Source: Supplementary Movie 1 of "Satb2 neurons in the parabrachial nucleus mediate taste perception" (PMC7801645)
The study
The authors study neurons that express the transcription factor Satb2 in the parabrachial nucleus (PBN), a brainstem relay for taste in mice. They record the activity of these neurons, silence or stimulate them, and test how mice respond to taste solutions.

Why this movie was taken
It is cited where the authors describe recording from water-restricted, awake mice that lick freely for water or taste solutions. Satb2-Cre mice received Cre-dependent GCaMP6s (calcium sensor, brighter when calcium rises) and hM3Dq:mCherry in the PBN on one side. A head-mounted miniature microscope images through an implanted GRIN lens 0.5 mm wide. The single greyscale panel shows GCaMP6s fluorescence; the bright spots are taken to be labelled cells. Recordings were made at 10 frames/s; a standard trial had a 30 s baseline, 10 s access from the first lick, then 60 s after. The caption does not say which solution was given, when licking starts, or the playback speed. No clock or scale bar is seen in the first and last frames.

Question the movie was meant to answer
Does fluorescence in individual Satb2 neurons change during the recording and, if so, in which cells, in what direction and when?

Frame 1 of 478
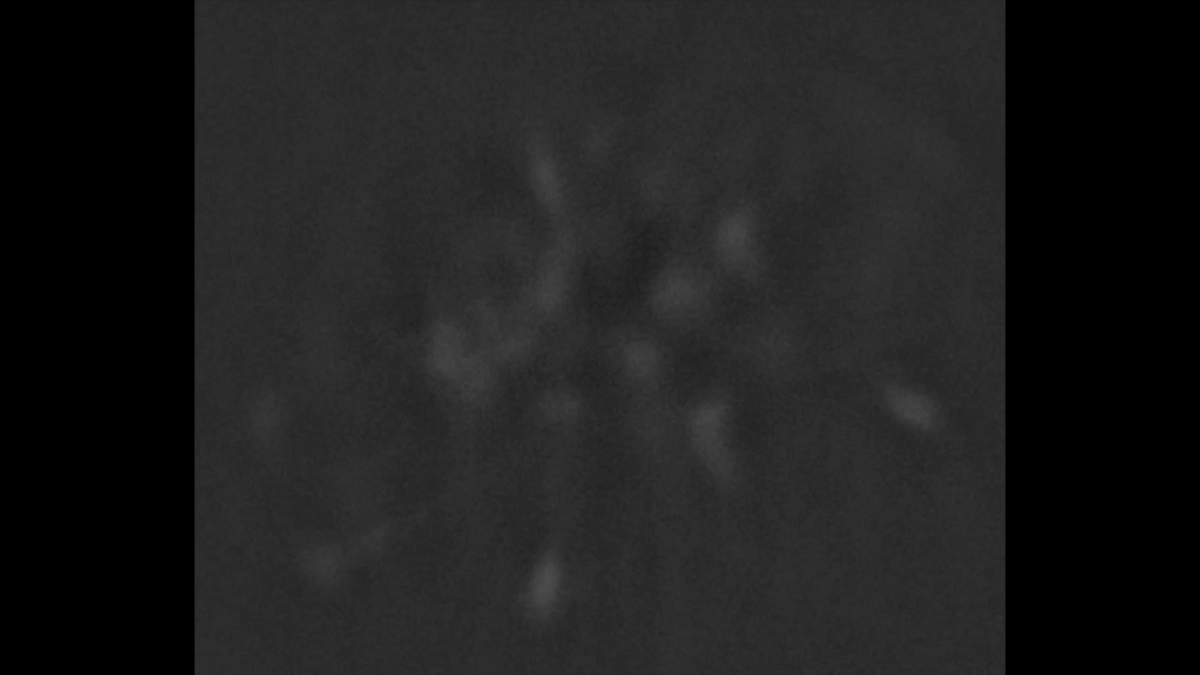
Satb2 neurons of the parabrachial nucleus sit at the brainstem taste relay. In rodents, taste signals from the tongue and palate reach the rostral nucleus of the solitary tract, which excites parabrachial neurons that in turn project to the gustatory thalamus and forebrain. When such a neuron fires, calcium enters through voltage-gated channels and binds GCaMP6s, so its soma brightens within a fraction of a second and fades over a second or more. The sensor therefore reports bursts of firing in smoothed form. These cells may also carry hM3Dq, but that receptor should matter only if its ligand is given, and none is mentioned here. The recording asks which neurons respond as the mouse licks, and whether they respond together or separately.

At this moment roughly a dozen labelled neurons are faintly visible, scattered through the tissue and separated by unlabelled parenchyma. All are dim, with modest differences: a few compact somata at the periphery stand out, while the central ones are blurred, probably because they lie outside the focal plane. This fits low calcium and sparse firing, as in a baseline period, but one frame cannot separate activity from differences in sensor expression or depth. Later frames will be compared with this starting level, cell by cell.

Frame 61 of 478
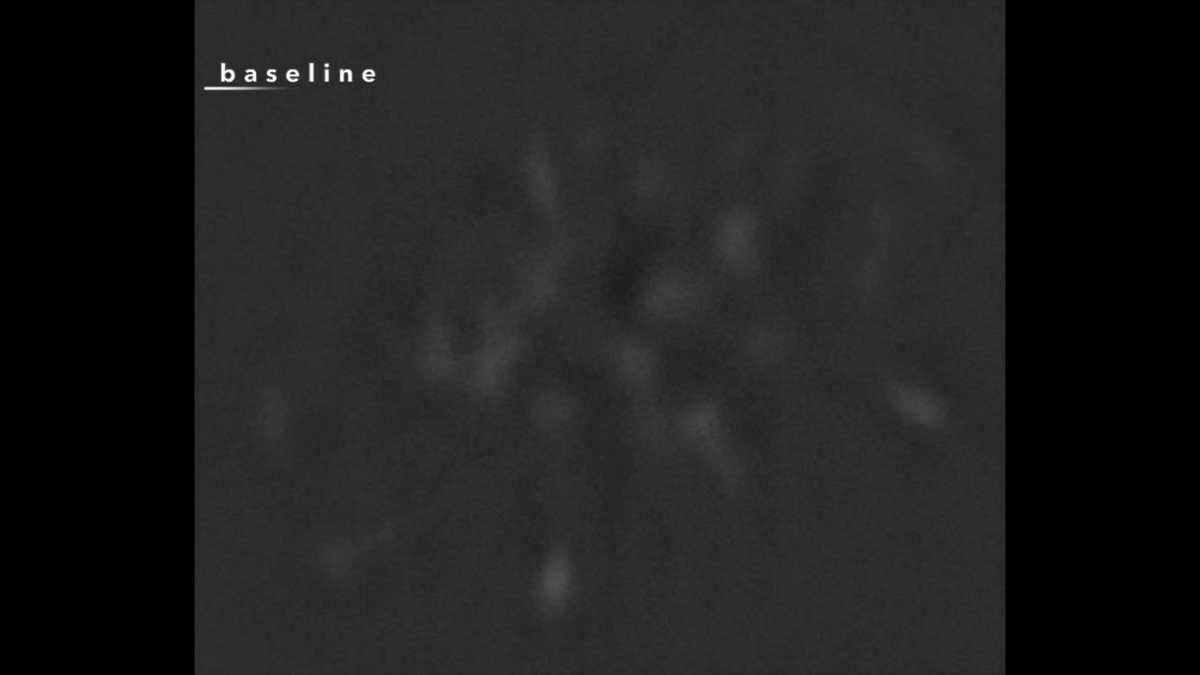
The Satb2 neurons stay quiet at the resolution of this recording, and the on-screen label now confirms the baseline period, before taste access. The same dim somata persist, and none shows a rise clearly larger than the variation between neighbouring frames. This fits little burst firing while no taste drive is expected, although GCaMP6s in such a dim, blurred field could miss isolated spikes or a steady low firing rate.

What does change is the tissue. The outlying somata shift slightly one way and several central ones the other, while the clustered cells beside the centre blur together and separate again. Because many cells change position and sharpness together, and partly reverse, the brainstem is probably moving or tilting under the lens as the awake mouse moves, with cells at different depths displaced differently. The brief sharpening of one clustered cell therefore cannot be read as calcium entry. A taste response will have to exceed these motion-related fluctuations.

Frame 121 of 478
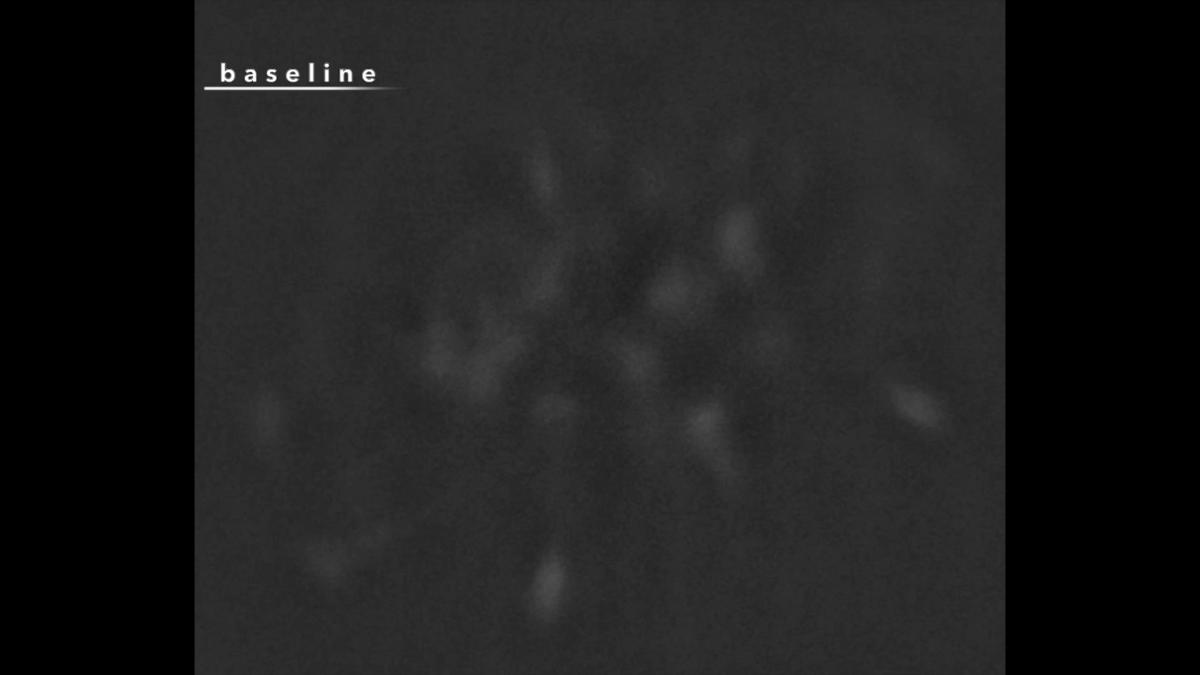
The Satb2 neurons remain at their resting calcium level through a further stretch of baseline. The same somata keep their dim fluorescence, and none shows the quick rise and slower decay expected of a burst reported by GCaMP6s. No group of cells brightens together either, so there is no sign of a shared spontaneous burst. In other recordings, parabrachial taste neurons of awake rodents often fire at a low ongoing rate. Such firing could persist here as a steady glow, so "quiet" means no resolvable transients, not silence.

The clustered cells beside the centre blur into one another early on, separate again, then partly merge by the end, while the outlying somata shift slightly. This recurrence supports the earlier reading of brain motion under the lens. The slightly crisper soma below the centre is within that variation, so it is not evidence of firing.

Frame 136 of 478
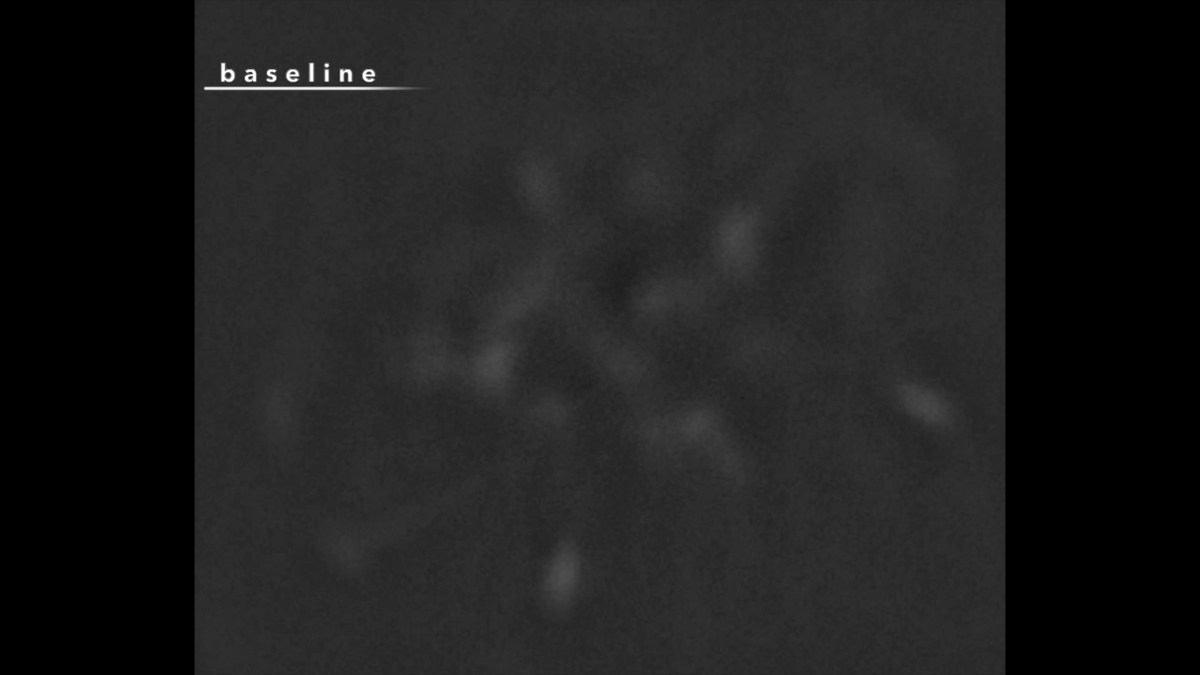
The Satb2 neurons still show no convincing calcium transient before taste access, but the brainstem moves again, mainly in the last third of this interval. The outlying somata at the sides and bottom shift one way while several central ones slide the other. This is the same opposed displacement seen earlier, and it is best explained by tissue at different depths tilting under the lens, perhaps as the mouse changes posture. The animal itself is not visible.

One clustered cell beside the centre becomes brighter and more compact during that shift. A burst could do this, but its neighbour fades and the soma below and to the other side of the centre smears out at the same moment. Gains and losses coinciding with displacement point to changing focus and overlap rather than calcium entry. Only a rise that outlasts or occurs without such movement would be good evidence of firing in this cell.

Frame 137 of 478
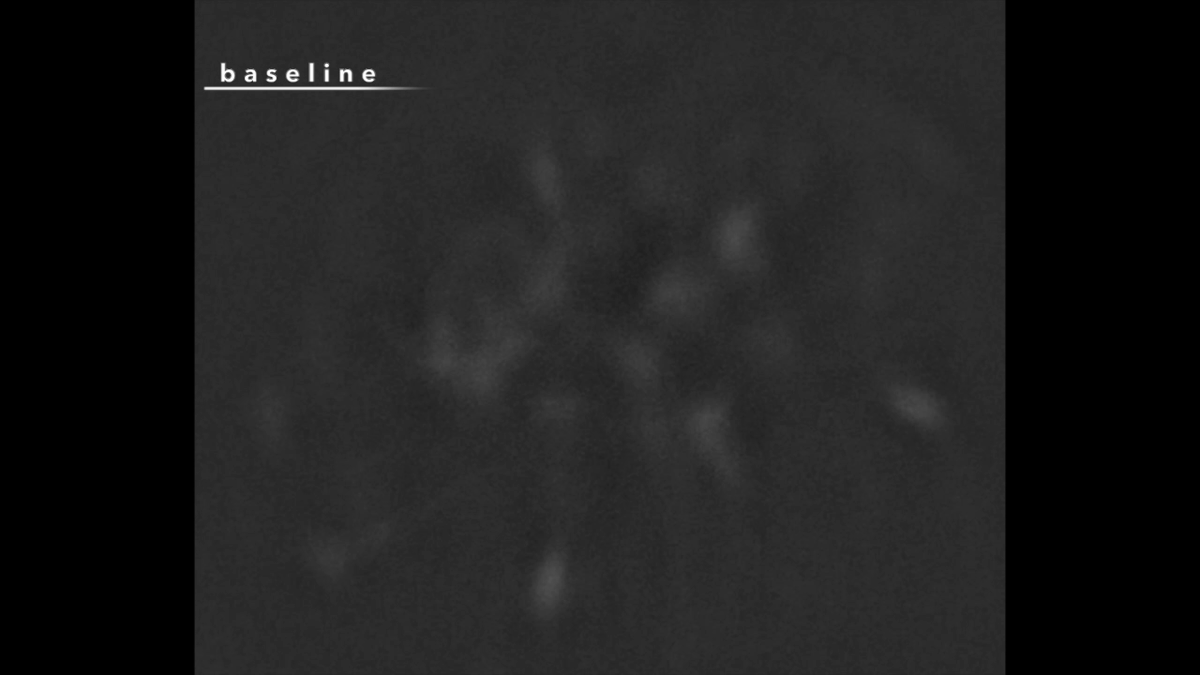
Brain motion, not calcium, accounts for this single-frame change in the Satb2 neurons. The outlying somata at the sides and bottom slip one way while several central ones slide the other, and the upper soma to one side of the centre barely moves. That pattern suits tissue tilting under the lens, with cells at different depths displaced by different amounts.

The step also tests the clustered cell that had brightened. It loses its compact peak at once and smears into its neighbours, while the adjacent cell and the soma across the centre, both faint or smeared before, become more distinct. GCaMP6s releases calcium slowly, so a real burst should fade over a second or more. If neighbouring frames are close to the 10 per second recorded, this loss is too abrupt; the playback speed is unknown, so timing alone is not decisive. The reversal with movement still weakens the case for firing, and the population remains without a convincing transient at baseline.

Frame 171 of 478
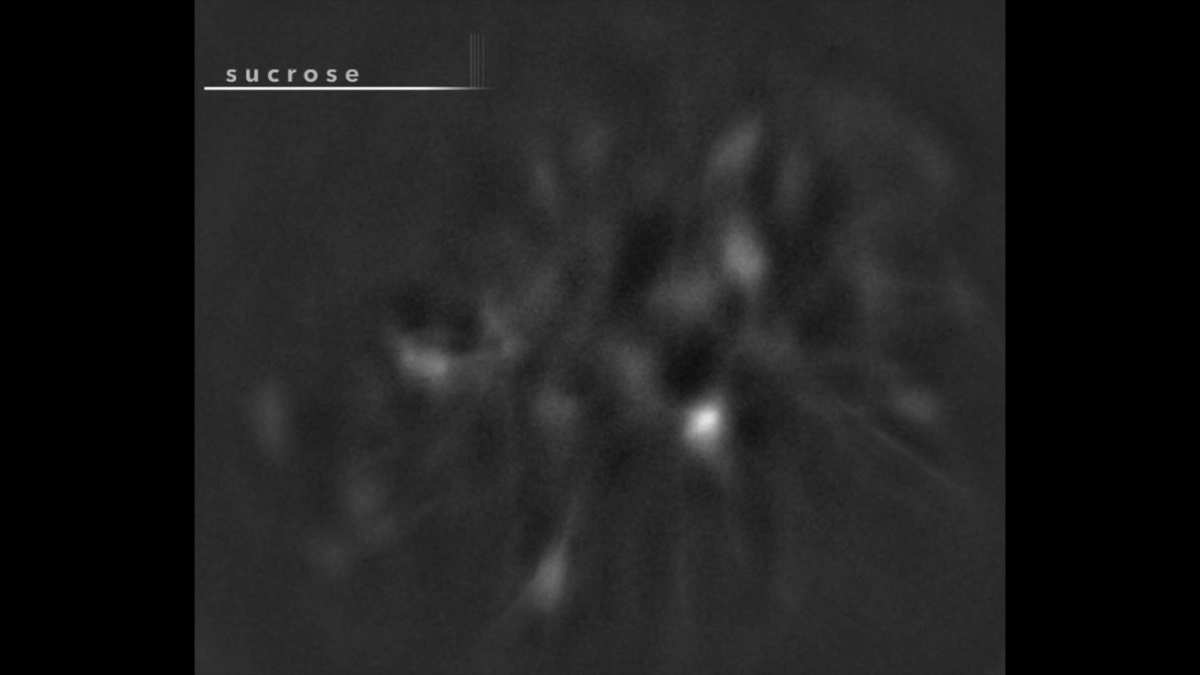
Several Satb2 neurons begin a calcium response as the mouse gets sucrose, which the label now names; the short ticks beside it probably mark licks. A further baseline tilt near frame 160 evoked no calcium rise. Then, within a few frames of the label fading in, the soma below and to one side of the centre (the first leader) becomes by far the brightest, and the outer clustered cell, the elongated upper soma and the upper soma beside the centre follow closely. These gains far exceed the baseline motion fluctuations. Firing driven through the solitary tract would open calcium channels and brighten GCaMP6s this quickly, and earlier calcium imaging found sweet-responsive Satb2 neurons here (reviewed in PMC11551065). Because the ticks fade in gradually, the rise cannot be timed exactly against the first lick.

The response is uneven: the central, bottom and inner clustered somata have only begun to brighten, and the far outlying lateral soma stays at its resting level. Fine processes also appear around the leaders. The dark gaps beside them deepen in step with the bright cells, which fits background subtraction in the displayed image rather than inhibited neurons. Sweetness cannot yet be separated from fluid, touch or licking itself.

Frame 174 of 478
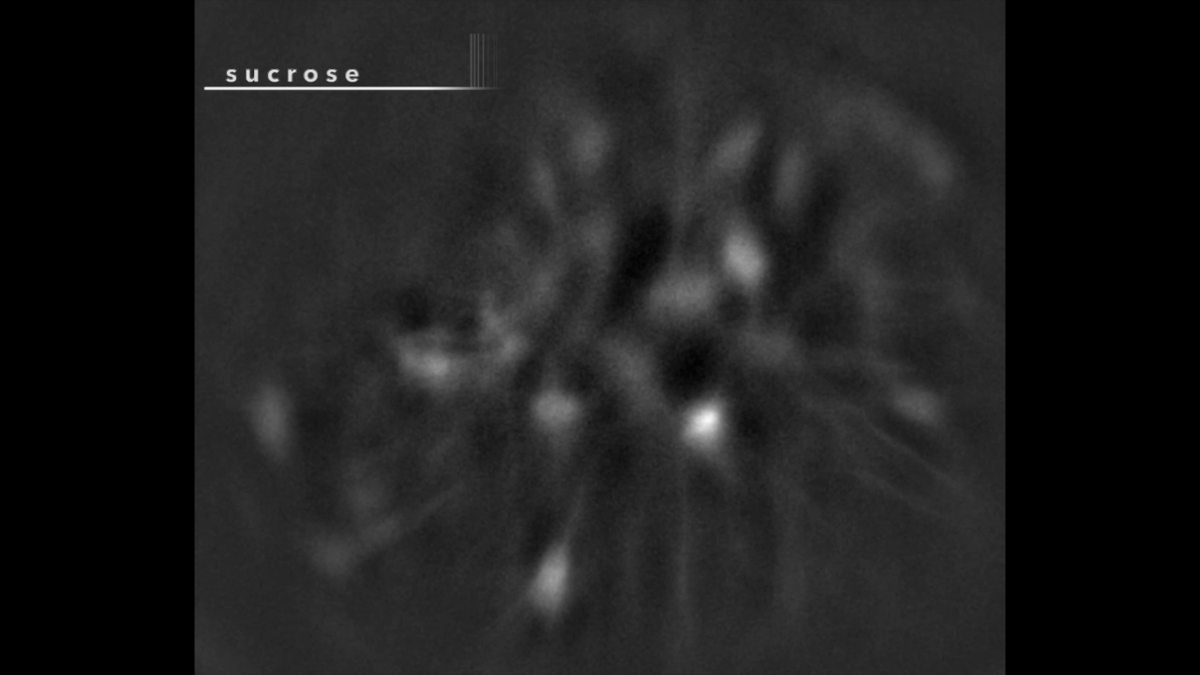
More Satb2 neurons join the response as sucrose access continues, so calcium is now rising across much of the visible population rather than in a few leading cells. The first leader reaches its maximum and holds it, while the upper soma beside the centre and the outer clustered cell continue to climb. The cell below the centre on the clustered side, the bottom soma, the central soma and the outlying soma on the clustered side brighten in every successive frame, and the far outlying soma now starts to leave its resting level. They barely change position, which favours calcium entry over displacement.

The timing differs between cells: the first leader and the elongated upper soma have just reached their peaks, whereas the bottom and far lateral somata are still early in their rise. The neurons may receive taste input at different strengths or latencies. Fine processes and a curved band at the edge also emerge, perhaps from calcium in neurites, although out-of-focus cells could contribute.

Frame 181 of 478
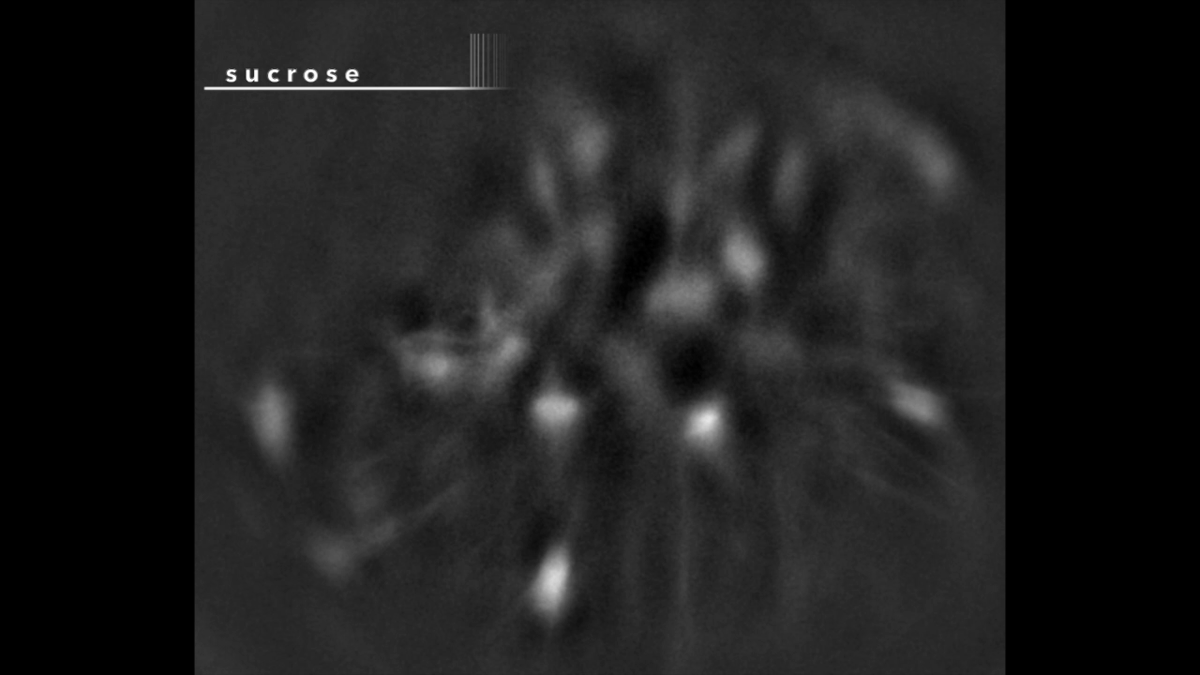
The Satb2 response is now shifting between cells as the mouse keeps licking sucrose, with more lick ticks appearing. The bottom soma, the cell below the centre on the clustered side, the inner clustered cell and both outlying lateral somata climb steadily without a clear change of position; the central soma and the curved band at the edge also gain. This gradual rise strengthens the calcium reading: repeated firing probably adds calcium faster than the cells clear it, and slow GCaMP6s sums the result.

The early leaders do not follow. The first leader slips slightly and the elongated soma slightly further from its peak, while the upper soma beside the centre crests and returns to about its starting level. With input apparently continuing, they may respond mainly at the onset of licking and then adapt, while the late risers receive weaker or slower drive. In anaesthetised rats, parabrachial responses to sucrose build slowly and lack the strong initial peak seen with salts and acids when the mouth has already adapted to water flow (PMC3790754). The early peak here could therefore include first contact with fluid or touch.

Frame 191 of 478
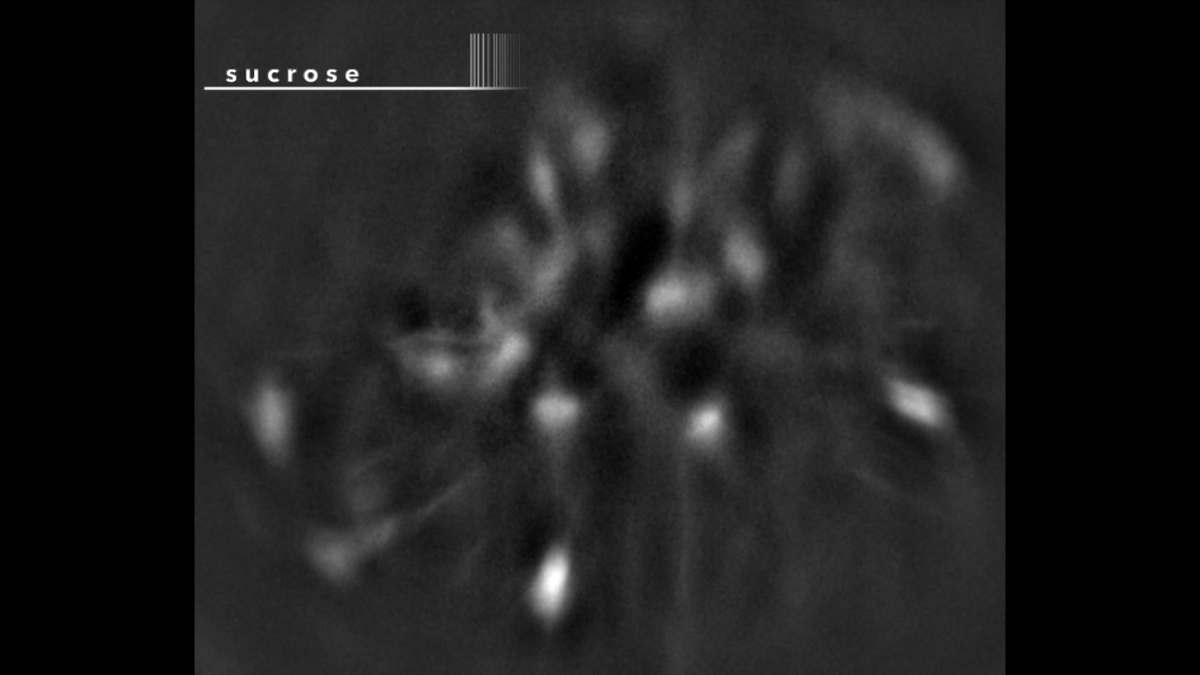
The Satb2 population continues to hand its response from early to late responders as the mouse keeps licking sucrose. The central soma, until now a broad blur, brightens gradually, mainly on one side; the inner clustered cell gains strongly, and a slender soma above the clustered cells climbs out of its dim baseline. The bottom soma and the far outlying soma keep rising, the bottom one until the display clips it. Meanwhile the first leader dims further, as do the upper soma next to the centre and the elongated cell above it. The cell below the centre on the clustered side crests and slips slightly, and the outer clustered cell also turns down after a late crest.

These opposite trends develop steadily with little displacement, even between the adjacent central and upper somata and between the two clustered cells. This favours cell-specific calcium dynamics and strengthens the case for adaptation in the early leaders. The inner clustered cell's gain is also much larger than any change it showed during baseline tilts, so it counts as a response. The late cells are probably integrating repeated taste or lick-related input; local inhibition could also help quiet the leaders, but nothing here tests that.

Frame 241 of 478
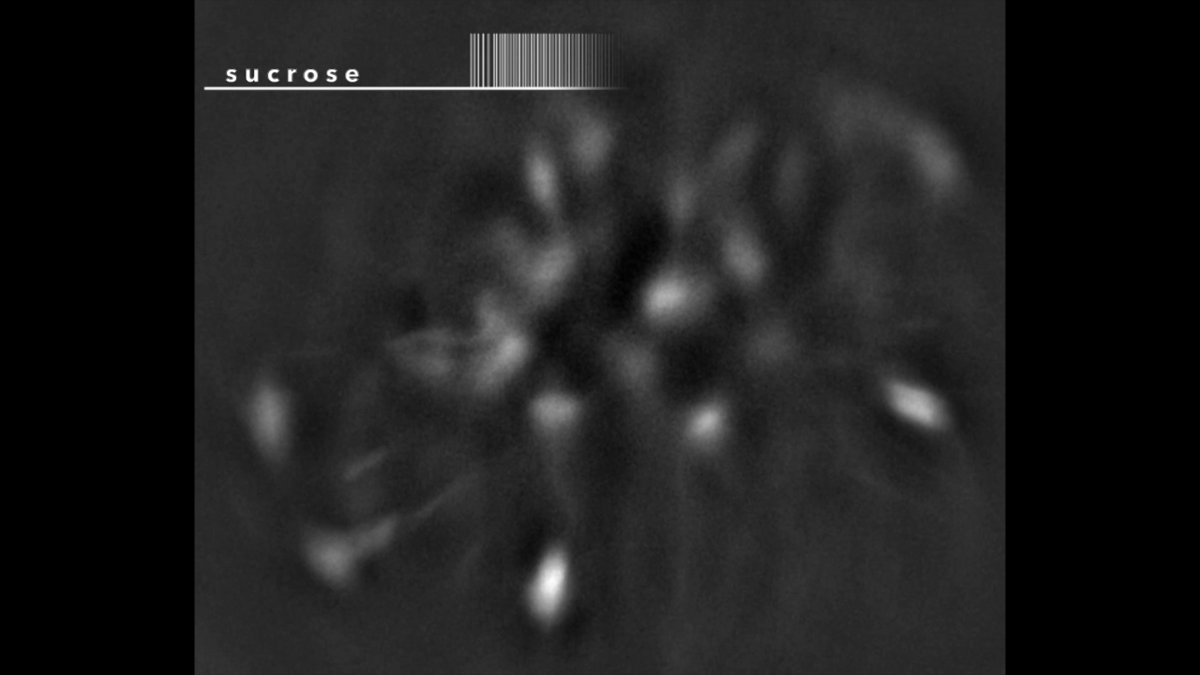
The Satb2 population passes its peak and settles into a high but slowly falling level while the mouse licks in a long, nearly unbroken bout, shown by densely packed ticks. The central, inner clustered and slender somata keep rising to about frame 200, and the slender soma by nearly half of its earlier gain, before all three slip back. The far outlying soma holds its level best. The bottom soma stays brightest, but it is clipped by the display for most of this interval, so its apparent steadiness is not a measure of calcium. GCaMP6s signal should fade within seconds once firing stops, so persistence across this many licks suggests that continuing input replaces much of the calcium these neurons clear.

Decline remains uneven. The outer clustered cell fades most, and the first leader, the upper soma next to the centre and the cell below the centre on the clustered side dim steadily. At the same time two faint somata near the first leader, one toward the centre and one on the outer side, begin to regain signal after an early peak and dip. Because individual cells fall, hold and rise without matching displacement, adaptation and recruitment probably run together. Sustained activity during licking still does not separate sweetness from fluid or mouth movement.

